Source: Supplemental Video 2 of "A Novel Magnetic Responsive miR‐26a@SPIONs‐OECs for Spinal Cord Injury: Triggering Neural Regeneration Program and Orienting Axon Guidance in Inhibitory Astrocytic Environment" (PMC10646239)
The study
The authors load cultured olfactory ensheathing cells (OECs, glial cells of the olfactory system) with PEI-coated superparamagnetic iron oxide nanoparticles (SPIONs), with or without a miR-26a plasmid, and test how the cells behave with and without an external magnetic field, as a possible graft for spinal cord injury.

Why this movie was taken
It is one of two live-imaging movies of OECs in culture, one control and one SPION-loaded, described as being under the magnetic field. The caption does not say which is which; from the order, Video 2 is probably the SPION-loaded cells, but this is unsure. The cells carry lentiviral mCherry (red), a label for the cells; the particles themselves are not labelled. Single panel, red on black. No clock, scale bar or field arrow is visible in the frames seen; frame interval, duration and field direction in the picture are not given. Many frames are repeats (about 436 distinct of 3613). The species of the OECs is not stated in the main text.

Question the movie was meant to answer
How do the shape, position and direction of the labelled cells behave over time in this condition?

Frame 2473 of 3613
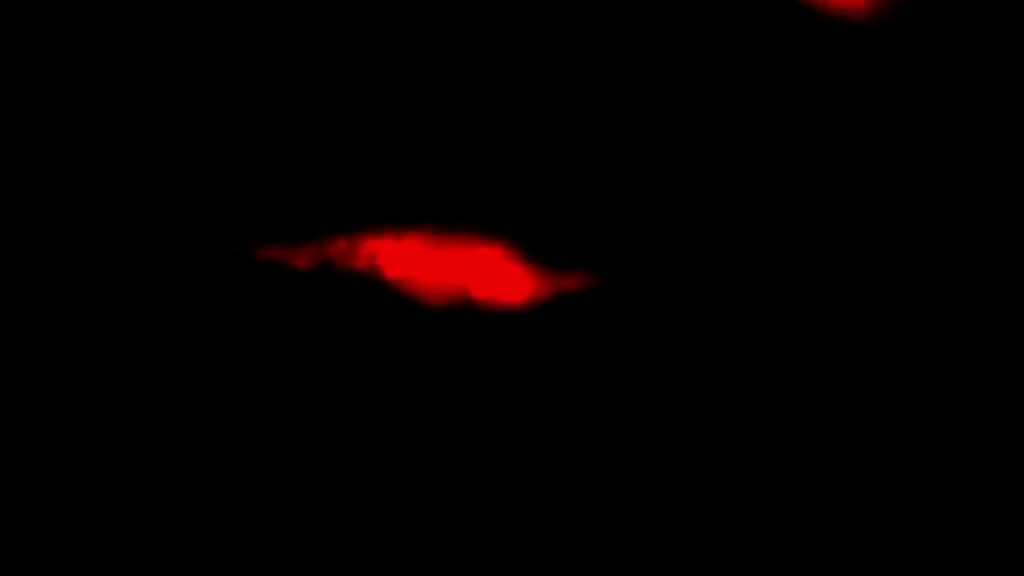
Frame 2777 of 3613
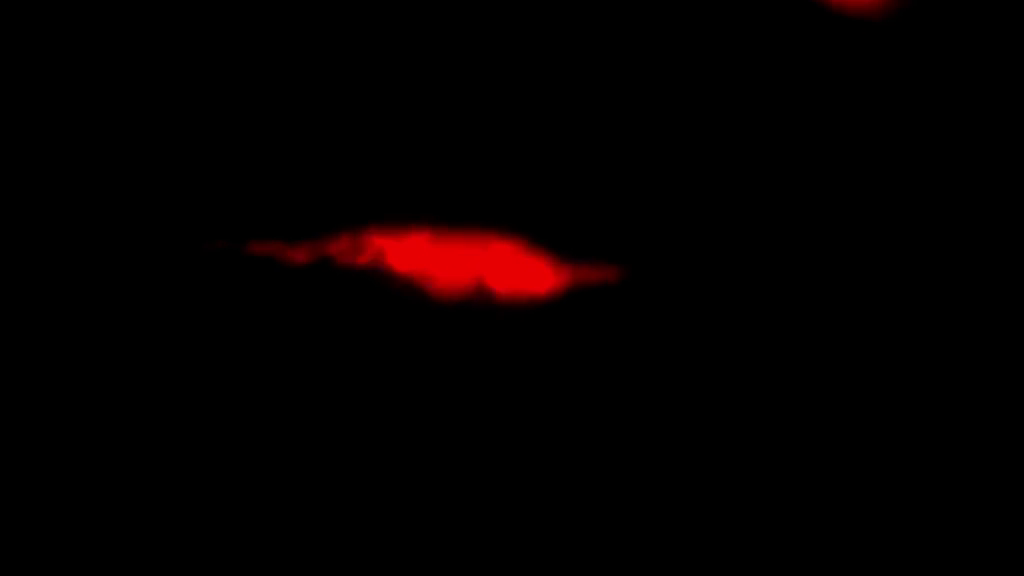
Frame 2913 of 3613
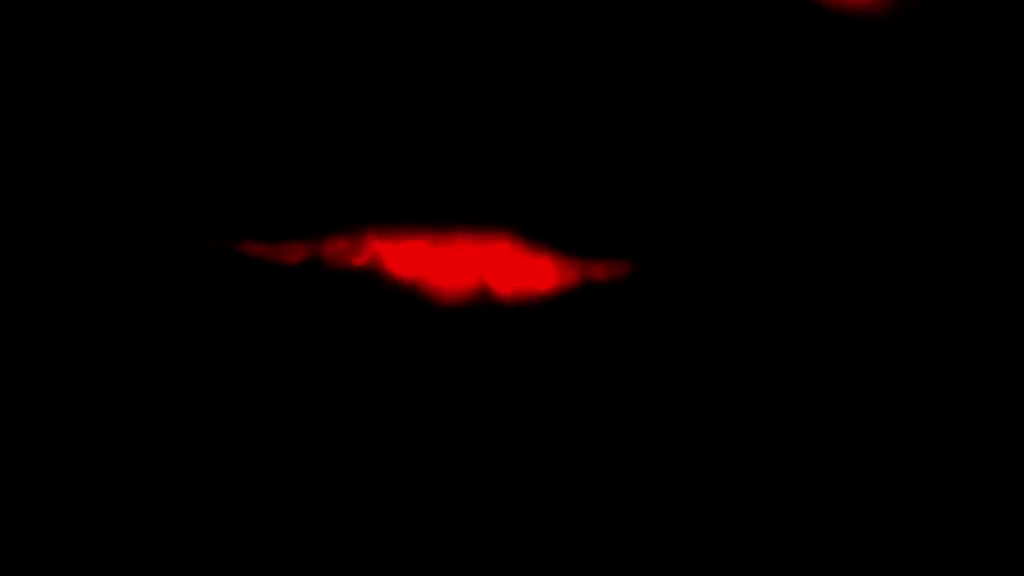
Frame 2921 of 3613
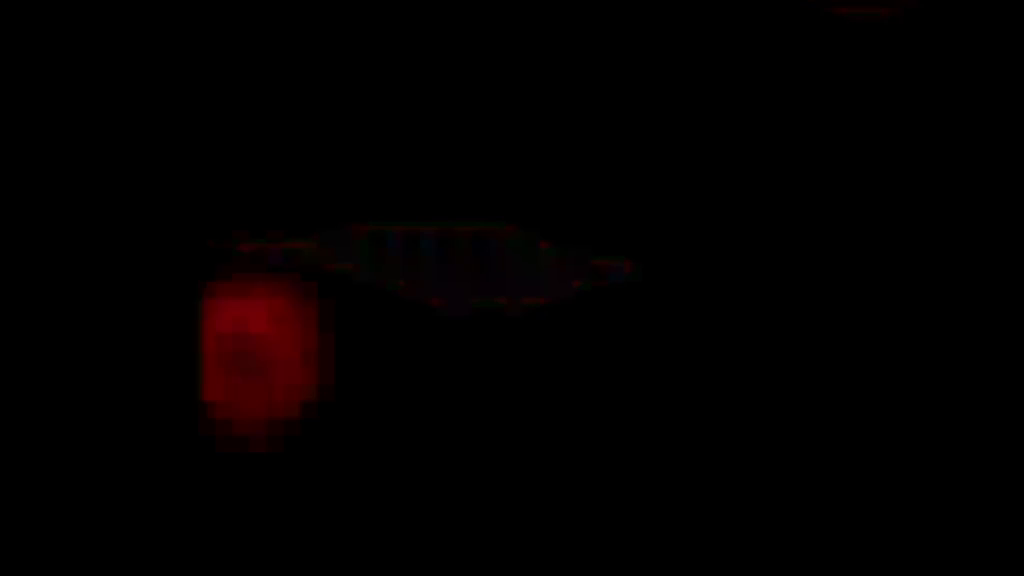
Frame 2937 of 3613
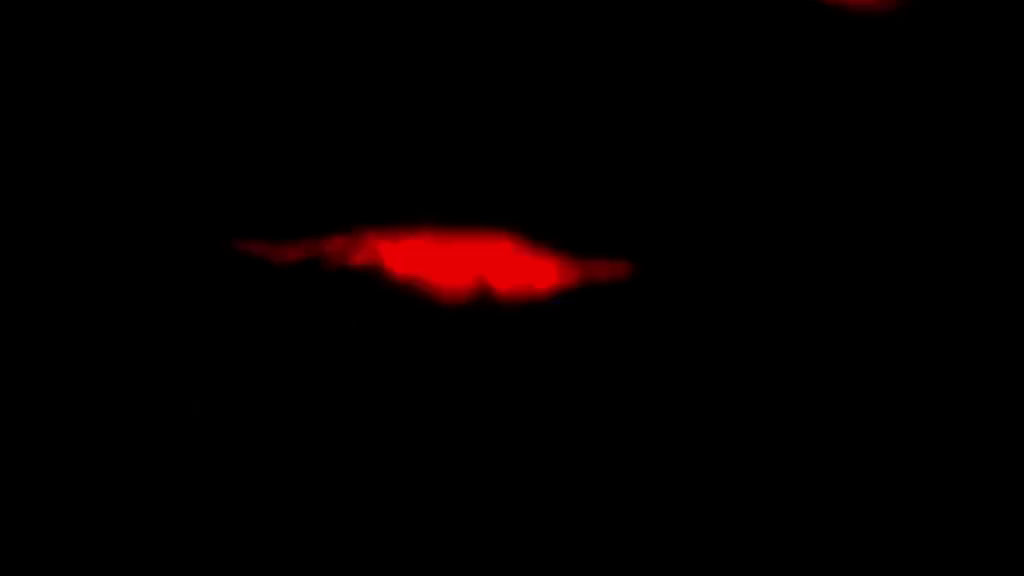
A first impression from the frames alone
The waist forms beside the front lobe, not in the original dim zone between the two lobes. Seen: up to about frame 2371 a broad, dimmer middle zone lies between two bright lobes. The cleft then appears at the rear edge of the front lobe. The former middle zone stays behind it as a belly attached to the rear lobe, and by frames 3593-3609 the rear part has a step between its upper shoulder and this belly. This revises the summary, which treated the early dim zone and the late waist as one structure. The cleft is one-sided (lower margin) until about frame 3401, when the upper margin also indents, and it stays at the same boundary as the cell lengthens. Inference: a fixed, uneven partition may be easier to explain by a pre-existing boundary (two overlapping or attached cells, or an incompletely separated pair) than by a uniform body necking at its thinnest point. A stiff nucleus in the front lobe could also place the neck at its edge.

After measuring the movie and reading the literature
Stretching glial cell narrows off-centre, beside its front lobe
In one filmed olfactory glial cell that stretched to about twice its length, a narrowing grew from the lower front corner of an earlier dim middle zone and kept nearly the same share of the glow behind it, but the film cannot show whether this is one cell or two.

Cause cannot be tested here: there is no nuclear or membrane label, the interior is saturated, and the onset falls in an abrupt jump at frames 2010-2017. Everything below concerns 1 cell in 1 movie, which Fig. 1L identifies as SPION-loaded.

The first reader said that the late waist is not the early dim zone, but a cleft beside the front lobe. The pixels support this in part. At frames 2325-2430 two minima coexist, the dim zone near x=431 and the notch near x=457. The dim minimum then fades and the thickest part of the cell lies behind the notch. The notch is tracked from x=450 to 566, deepens to 18 px, and stays one-sided until about 3403.

Three results narrow the claim. The notch is already present at 2017, not only after 2371. The dim valley after the jump is oblique, and the notch is its lower-front end. Before the jump, the deepest lower-margin dip lies in the dim zone itself, although thresholding may exaggerate it. So the waist grows from the front-lower corner of that zone, and a link with it is not excluded.

A further test asked whether the notch is a stable boundary. From 2100 to the end, 0.547-0.584 of the fluorescence lies behind it, while the rear part lengthens from 95 to 183 px and the front from 70 to 150 px. This supports the reader's idea that the boundary is kept, but it moves with the cell and is equally expected from near-proportional stretching. It also weakens my own first account, because a belly that lengthens this much is unlikely to be one rigid nucleus. I now give 0.45 to uneven thinning of one cell and 0.2 to two attached or incompletely separated cells. The neck is bright and continuous at the end, at 42% and 52% of the two lobes' column sums, so separation is not seen.

The other movie's single unloaded cell has no such waist (0 of 1), which tests neither particles nor field.

The passages I read in the paper mention only oriented migration; Fig. 1L shows the long cell too small to place the waist, and Figs 4, 6, S1 and S4 do not show it. The nearest opened work, on soma translocation in cultured OECs, makes the general behaviour ordinary. What remains is a shape detail in 1 cell.

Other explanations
1. Two attached or overlapping cells, or an incompletely separated pair: 0.2 (raised from 0.12). For: two bright lobes from early on (63-77 grey-level valley at 449-883); oblique one-sided cleft; signal share on each side constant within 0.04 over 2100-3613. Against: smooth contour without a stable notch at 1954-2010; one process at each end; no division seen; bright continuous neck, never two outlines. Untested: no nuclear or membrane label, saturated interior.

2. Nucleus in the front lobe, neck at its rear edge: 0.15. For: notch stays beside that lobe. Against: the front part lengthens 70 to 150 px, hard for one rigid nucleus; rear lobe equally bright. Untested.

3. The waist is simply the original dim zone necking, displaced forward by stretch: 0.12. For: early lower dip lies in the dim zone; notch is one end of the same valley; column averages join them. Against: two separate minima at 2325-2430.

4. Saturation, compression or splice as the whole effect: 0.06. For: saturation, blocky edges, jump at 2017. Against: notch moves smoothly over 116 px and agrees at thresholds 100 and 160. These do hide the onset and the fate of the dim zone.

5. Particle load pulling one lobe: 0.02. Particles unlabelled, field direction not marked in the movie, 1 cell.

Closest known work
Nearest: PMC5498622 (opened, passages): time-lapse of cultured OECs with leading front, soma, trailing process and soma translocation. Same: a polarised, elongating OEC. Left as new: only the position of a waist between two bright lobes in 1 cell.
PMC5532600 (opened, passages): swelling ahead of the nucleus in migrating neurons; the review says it is not found in other migrating cell types. No nucleus is visible here, so a match cannot be claimed.
PMC3709706 (opened, passages): magnetised OECs move to a magnet, with no morphology change from labelling.
PMC4216124 (opened, passages): OEC time-lapse, mainly bipolar cells.
PMC5368970 (opened, passages): SPION-driven Schwann cell migration, no single-cell necking in passages read.
PMC5127043 (opened, passages): nanoparticles raise binucleate cells through failed cytokinesis (9.97% against 0.83%, polystyrene, macrophages). A lead for the two-cell rival only.

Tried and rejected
Column averages alone: they join the dim minimum to the neck; row-by-row profiles show an oblique valley with two ends. Rigid nucleus filling the belly: weakened, because the rear part doubles in length. Forward flow of cytoplasm across the notch: no net change in signal share seen, though saturation limits this. Notch depth before frame 883: not comparable, thresholds cut a dim cell. Whole-field drift: the rear shoulder stays near x=341-351 at 2031-2885 while the front advances; after 3500 the rear edge also moves forward (362 to 378). Compression blocks: rejected by smooth motion. First concavity run failed and was redone. Searches found no matching OEC waist.

